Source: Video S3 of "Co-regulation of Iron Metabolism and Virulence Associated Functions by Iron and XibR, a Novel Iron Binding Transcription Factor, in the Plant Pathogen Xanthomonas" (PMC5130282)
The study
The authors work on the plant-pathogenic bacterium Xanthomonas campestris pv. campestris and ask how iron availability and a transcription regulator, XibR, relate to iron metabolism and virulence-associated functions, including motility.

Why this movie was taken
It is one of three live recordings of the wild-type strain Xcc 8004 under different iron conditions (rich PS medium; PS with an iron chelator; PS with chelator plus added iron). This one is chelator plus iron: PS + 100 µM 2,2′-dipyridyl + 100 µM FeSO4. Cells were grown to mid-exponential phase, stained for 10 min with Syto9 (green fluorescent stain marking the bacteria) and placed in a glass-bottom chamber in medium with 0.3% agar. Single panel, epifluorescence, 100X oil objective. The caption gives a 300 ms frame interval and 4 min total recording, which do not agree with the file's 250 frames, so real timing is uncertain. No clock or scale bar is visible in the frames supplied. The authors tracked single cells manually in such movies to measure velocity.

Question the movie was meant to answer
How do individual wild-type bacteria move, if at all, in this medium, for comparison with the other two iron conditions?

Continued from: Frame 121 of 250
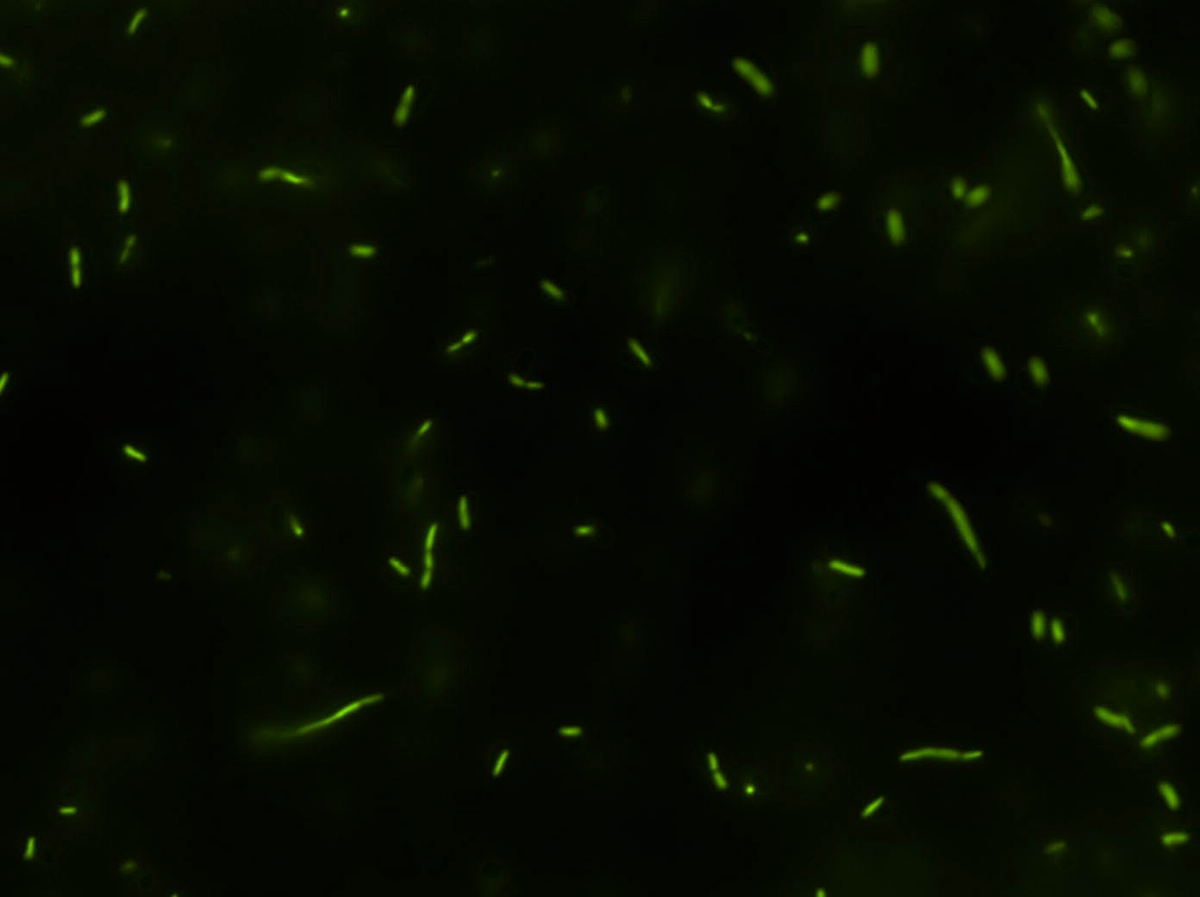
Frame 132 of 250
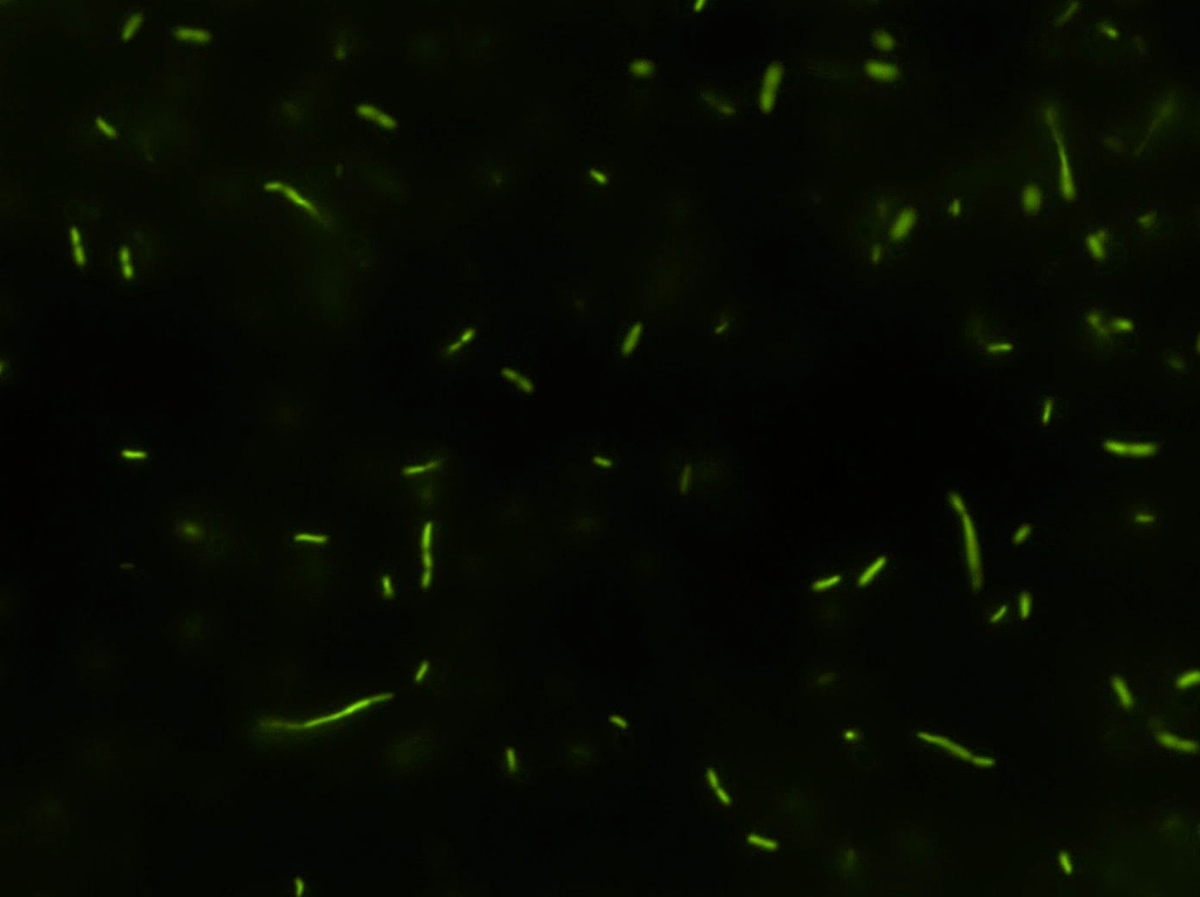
The short rods still wander by what looks like thermal turning and small steps. The two rods that ended side by side below the broad body form a brief V, separate, turn independently and remain a few body lengths apart, again without lasting adhesion. A small rod likewise touches the kinked body's lower end and then comes away. I see no sustained straight run.

The broad body now swings back toward upright, reversing its recent turn. That back-and-forth fits rotational diffusion better than steady propulsion or flow. A notch near its upper end becomes clear and persists as the body turns, strengthening my earlier hint of an unseparated daughter or chain. The elongated cell below tilts with its narrow end segment still attached across a flexing joint, so both long forms probably reflect incomplete separation.

The kinked body holds its place, and the left rod keeps pivoting on its spot, so both still look restrained while freely suspended neighbours drift.

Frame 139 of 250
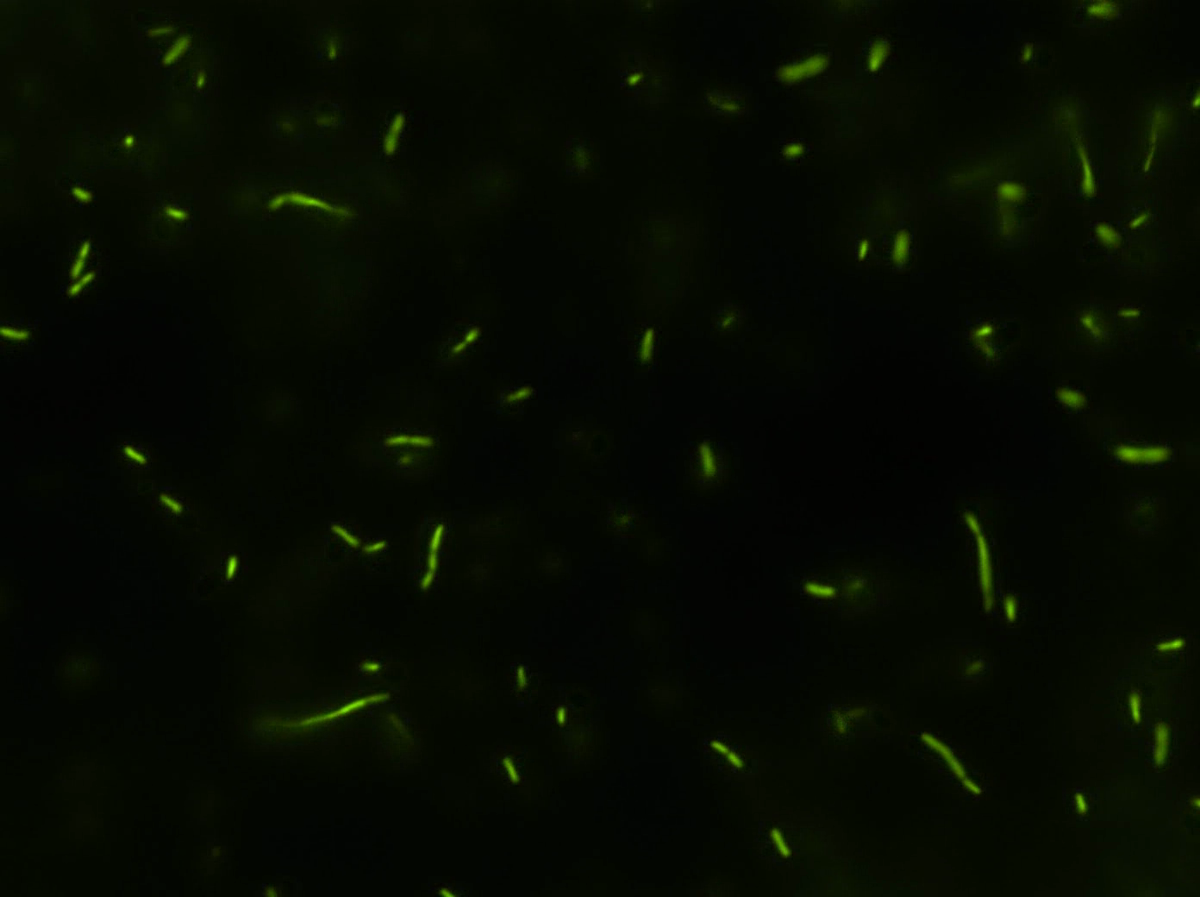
The short rods keep wandering like thermally driven particles, and their close encounters show a range of outcomes. Above the open space, a plump rod and a smaller one draw together, overlap and then stand apart side by side. The two rods left of the broad body nearly line up end to end, but one then shrinks to a point, as if tipping end-on, and fades out of focus. In the upper left, two other rods close in early and stay together in a shifting V or cross, so contact can outlast a few samples, though adhesion and shared confinement look the same here. I see no sustained straight run.

True links survive larger rotations. The elongated cell steepens with its end segment attached across a now sharper constriction, and the broad body keeps its notch, further favouring incomplete separation. The bent upper-left cell levels until its whole length is sharp, supporting tilting as the reason it was blurred. The kinked body flexes slightly in place, and the left rod still pivots on its spot.

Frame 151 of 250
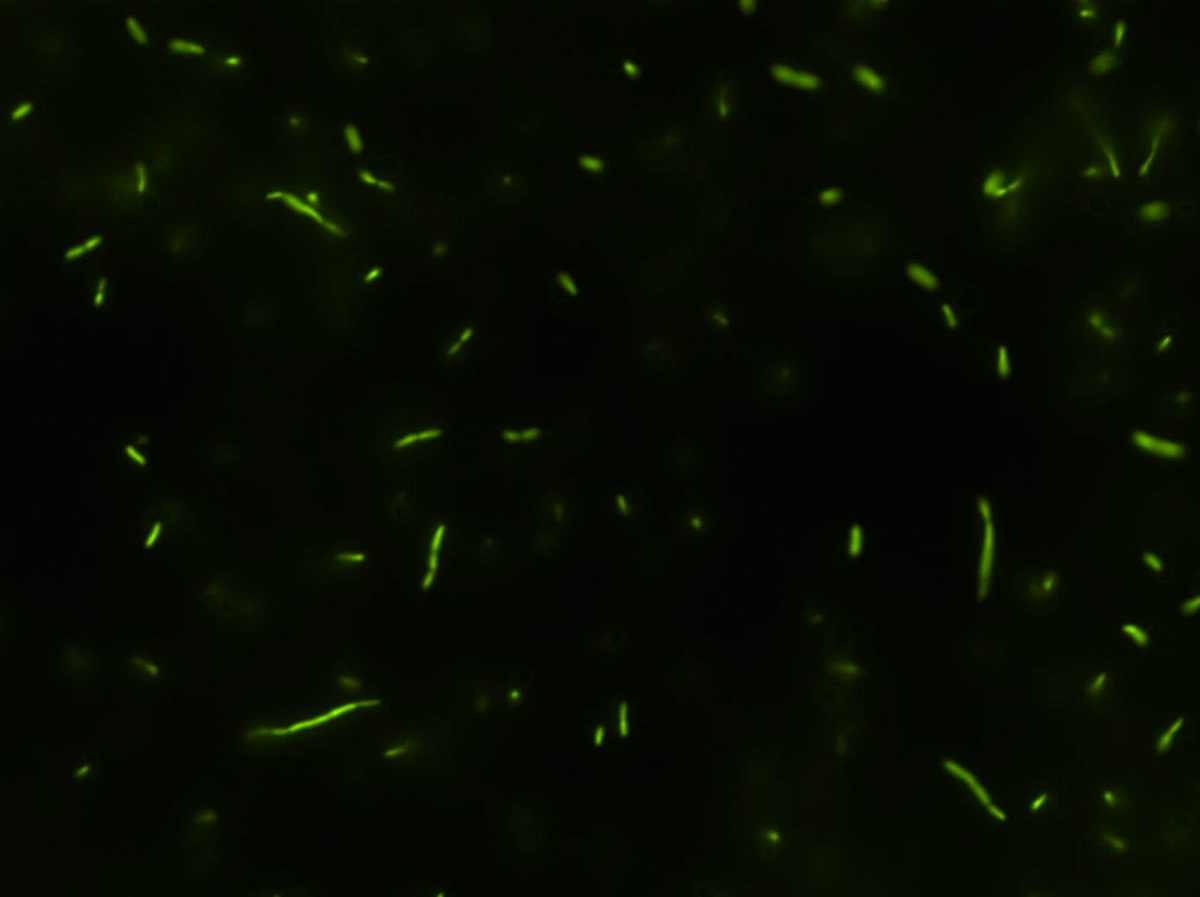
The short rods still turn and step irregularly, as thermal motion would produce, and I see no sustained straight run. The upper-left V opens early, and its two rods then turn separately while staying within a body length or two. That argues against firm adhesion and favours slow dispersal or a shared pore. An overlapping pair beyond the open space also separates, yet its members stay close. In a third rod nearer the broad body, rotation from flat to upright brings only a small shift.

The long forms move back and forth too: the elongated cell steepens, then relaxes while drifting slightly, its end segment still attached. The broad body tilts and returns upright, keeping its notch. These reversals again suit rotational diffusion of unseparated cells. The long filament's blurred end sharpens, so it has levelled into focus rather than grown.

The kinked body is unchanged and the left rod swings upright and back on its spot, so both remain restrained.

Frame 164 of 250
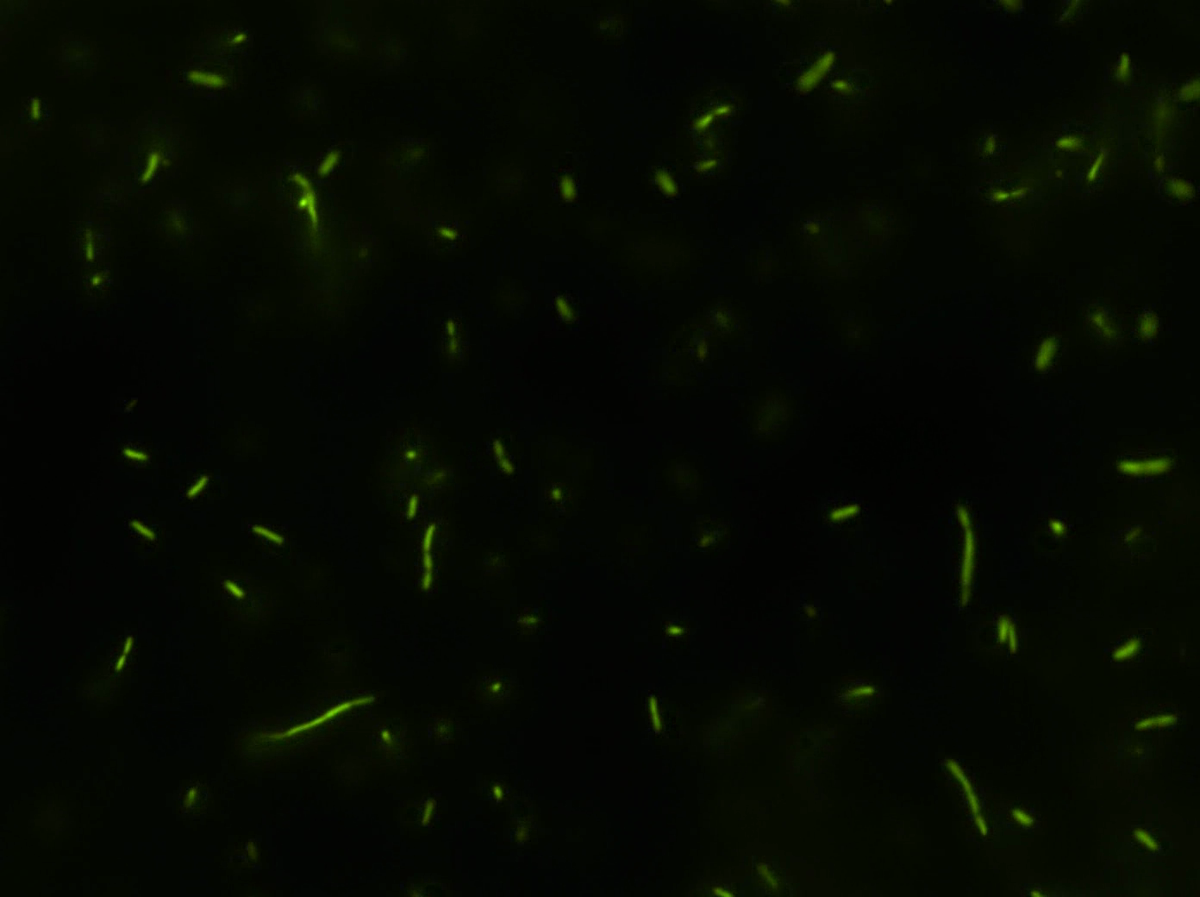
The short rods still behave as thermally driven cells, turning far more than they travel. The one left of the broad body swings from upright to flat, back to upright and over again while barely shifting. Another, in the open space above, drifts only a body length or two. A rod beyond it touches a blurred two-lobed cell that stays put, forms a shallow V, then separates, so this contact too was brief. I see no sustained straight run.

The bent upper-left body swings from shallow to steep, and its lower end blurs as that end probably dips out of focus. A small cell crosses it and then looks like a bright point, probably tipped end-on; contact and overlap in depth look alike here.

The broad body leans and returns upright while its notch sharpens to a narrow waist. The lower elongated cell bends at its joint with the end segment attached. Both still fit incomplete separation, but neither splits. The kinked body and left rod remain in place, probably restrained.

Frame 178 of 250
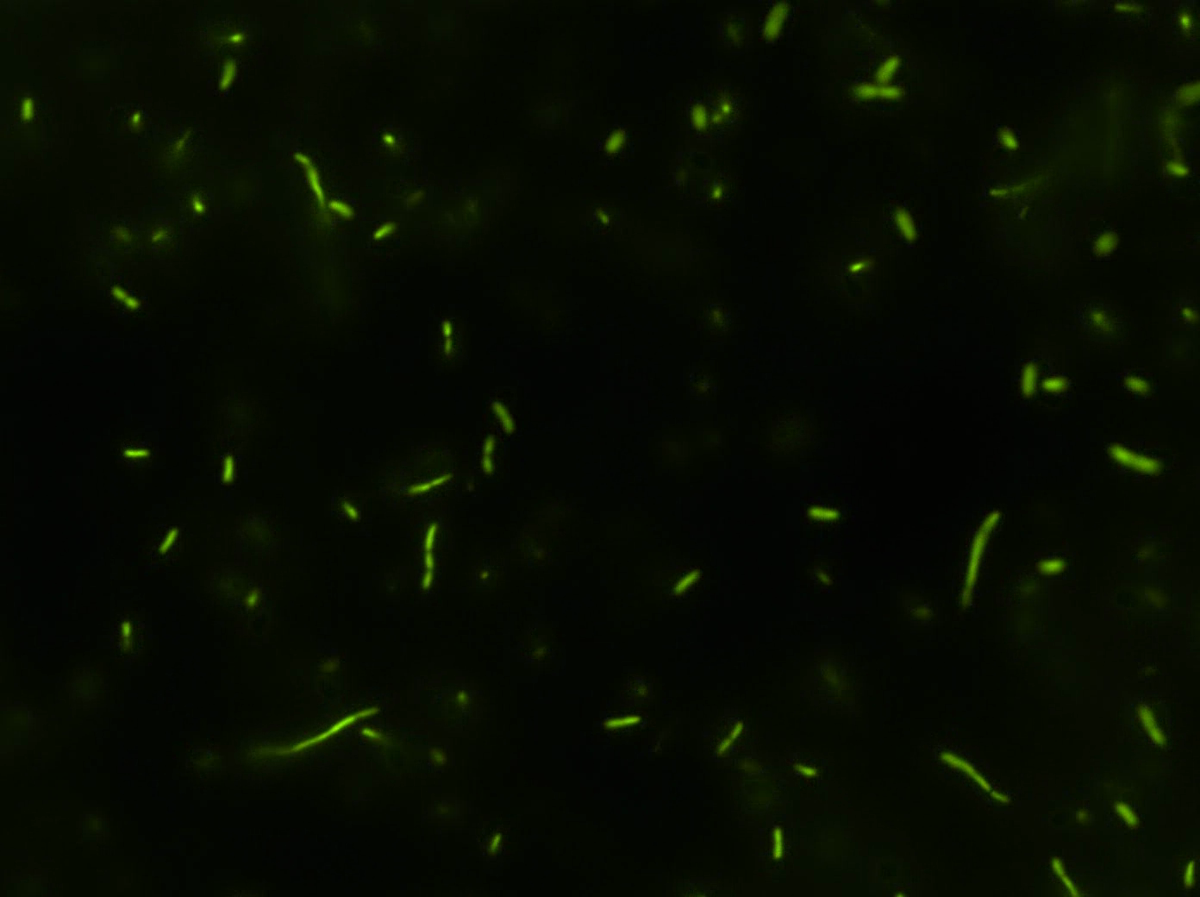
The short rods still behave as thermally driven cells, with rotation outpacing travel. The rod left of the broad body repeatedly alternates between flat and upright while barely shifting, and I see no sustained straight run.

Encounters vary in length. The V below the broad body opens into separately turning rods. Near the top edge, a plump rod and another rod meet at about frame 165, overlap while their angle changes, lie side by side with a clear gap near frames 176-177, and then touch again as a V. They are therefore not firmly bound, although a shared pore, weak adhesion or slow dispersal could keep them close.

Just above the kinked body, a blurred form levels into a sharp, elongated cell with a constriction, again showing that apparent short cells can be longer ones tipped out of plane. Nearby, two rods briefly line up end to end, then angle apart; the second probably entered focus, as the first did not shorten as division would require.

The broad body stays near upright, then leans quickly and partly returns. The lower elongated cell flattens as its joint flexes, its end segment still attached. The kinked body and pivoting left rod remain restrained.

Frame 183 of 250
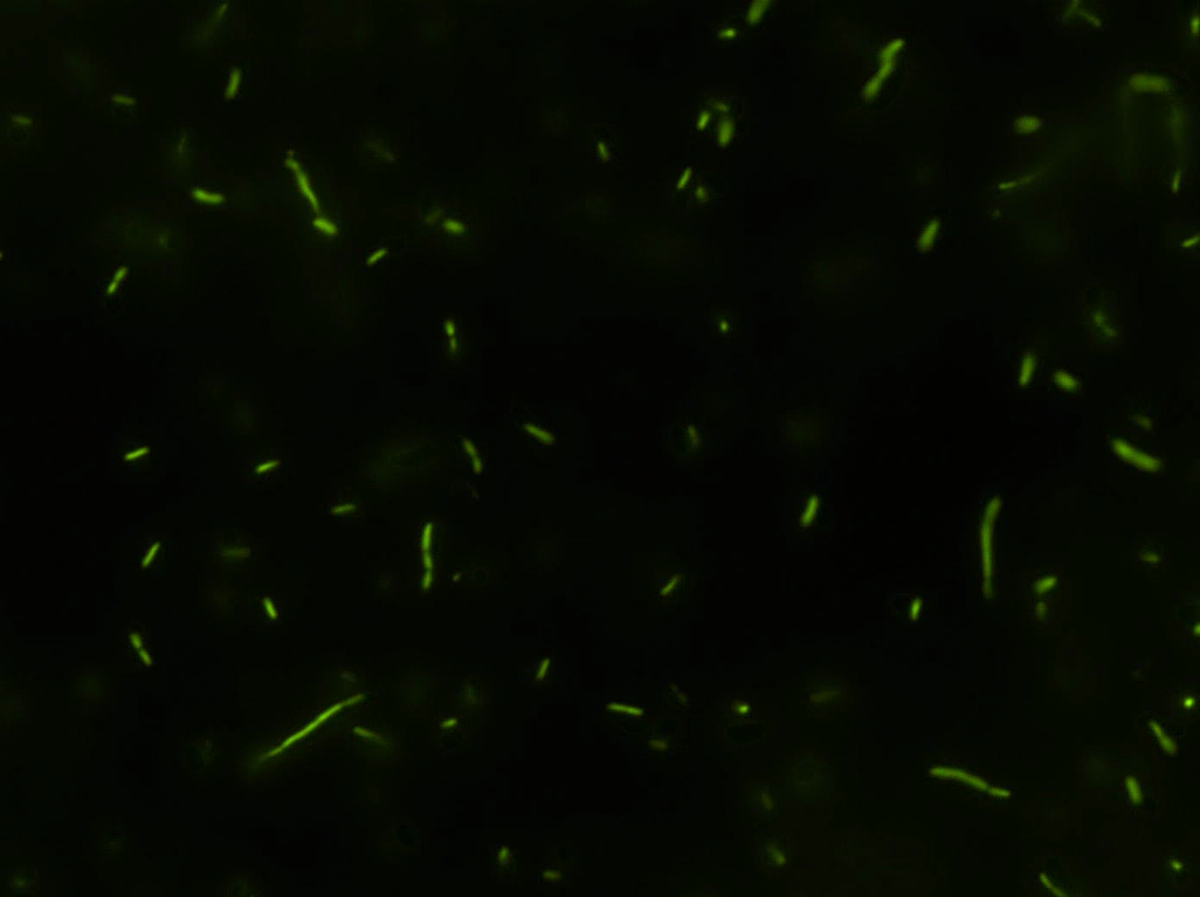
The short rods still behave as thermally driven cells, and following them frame by frame strengthens that reading, because the rods I can trace show no straight run. The rod left of the broad body turns from flat to upright and leans both ways while staying almost in place. A plump rod above swings through a large angle in one step, then turns more slowly. Such uneven reorientation without matching travel suits rotational diffusion, although weak propulsion remains possible.

The pair near the top edge goes from a V through an L and a hook to nearly end to end. The meeting point moves from ends to sides and back, which argues against a fixed bond between the two; closeness in one pore, weak adhesion or overlap in depth would all fit. Above the kinked body, two rods move apart while the elongated form beside them fades out of focus.

The broad body swings upright and the lower elongated cell flattens and arches, its end segment still attached. The long filament's blurred end levels into focus. The kinked body and pivoting left rod remain restrained.

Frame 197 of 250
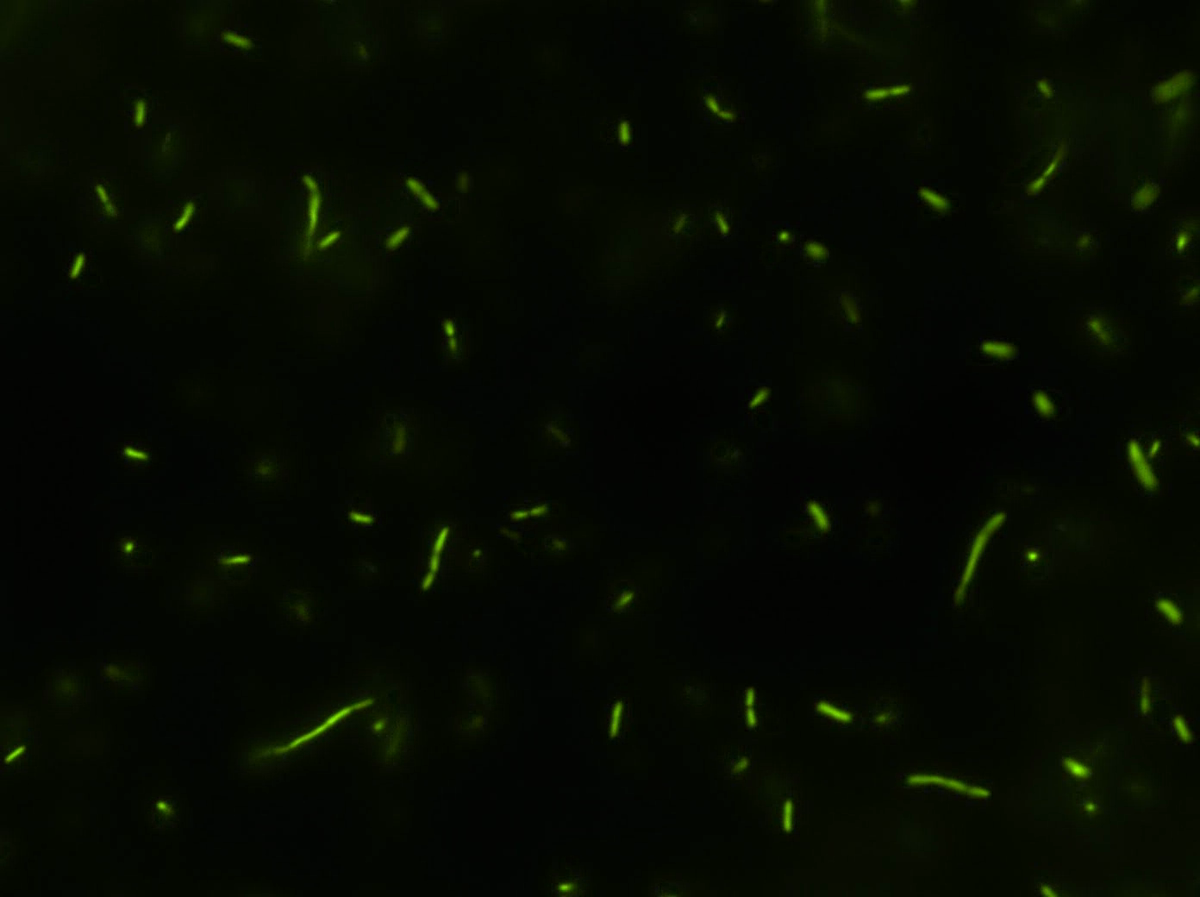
The short rods still behave as thermally driven cells. The rod left of the broad body leans one way and then the other, passes through flat and steepens again while hardly leaving its spot. A smaller rod below it also turns in place, then fades out of focus. I can trace no sustained straight run.

Contacts keep forming and loosening. Near the lower right, two rods meet, open into a V, bend into an angle and overlap, and by the end rods there lie apart, so this was probably another chance encounter. The top-edge pair also comes apart: after a T, one partner tips end-on at the other's upper end and fades out of focus by about frame 190, leaving one thick rod. That rod then sharpens into two lobes in line, as expected for a cell nearing division, so the two-part line is probably not the earlier pair.

The broad body leans slowly, and the lower elongated cell flexes and drifts slightly with its end segment attached. A two-lobed cell above the kinked body keeps to its neighbourhood while tilting, so it is probably loosely restrained, less tightly than the kinked body and the pivoting left rod.

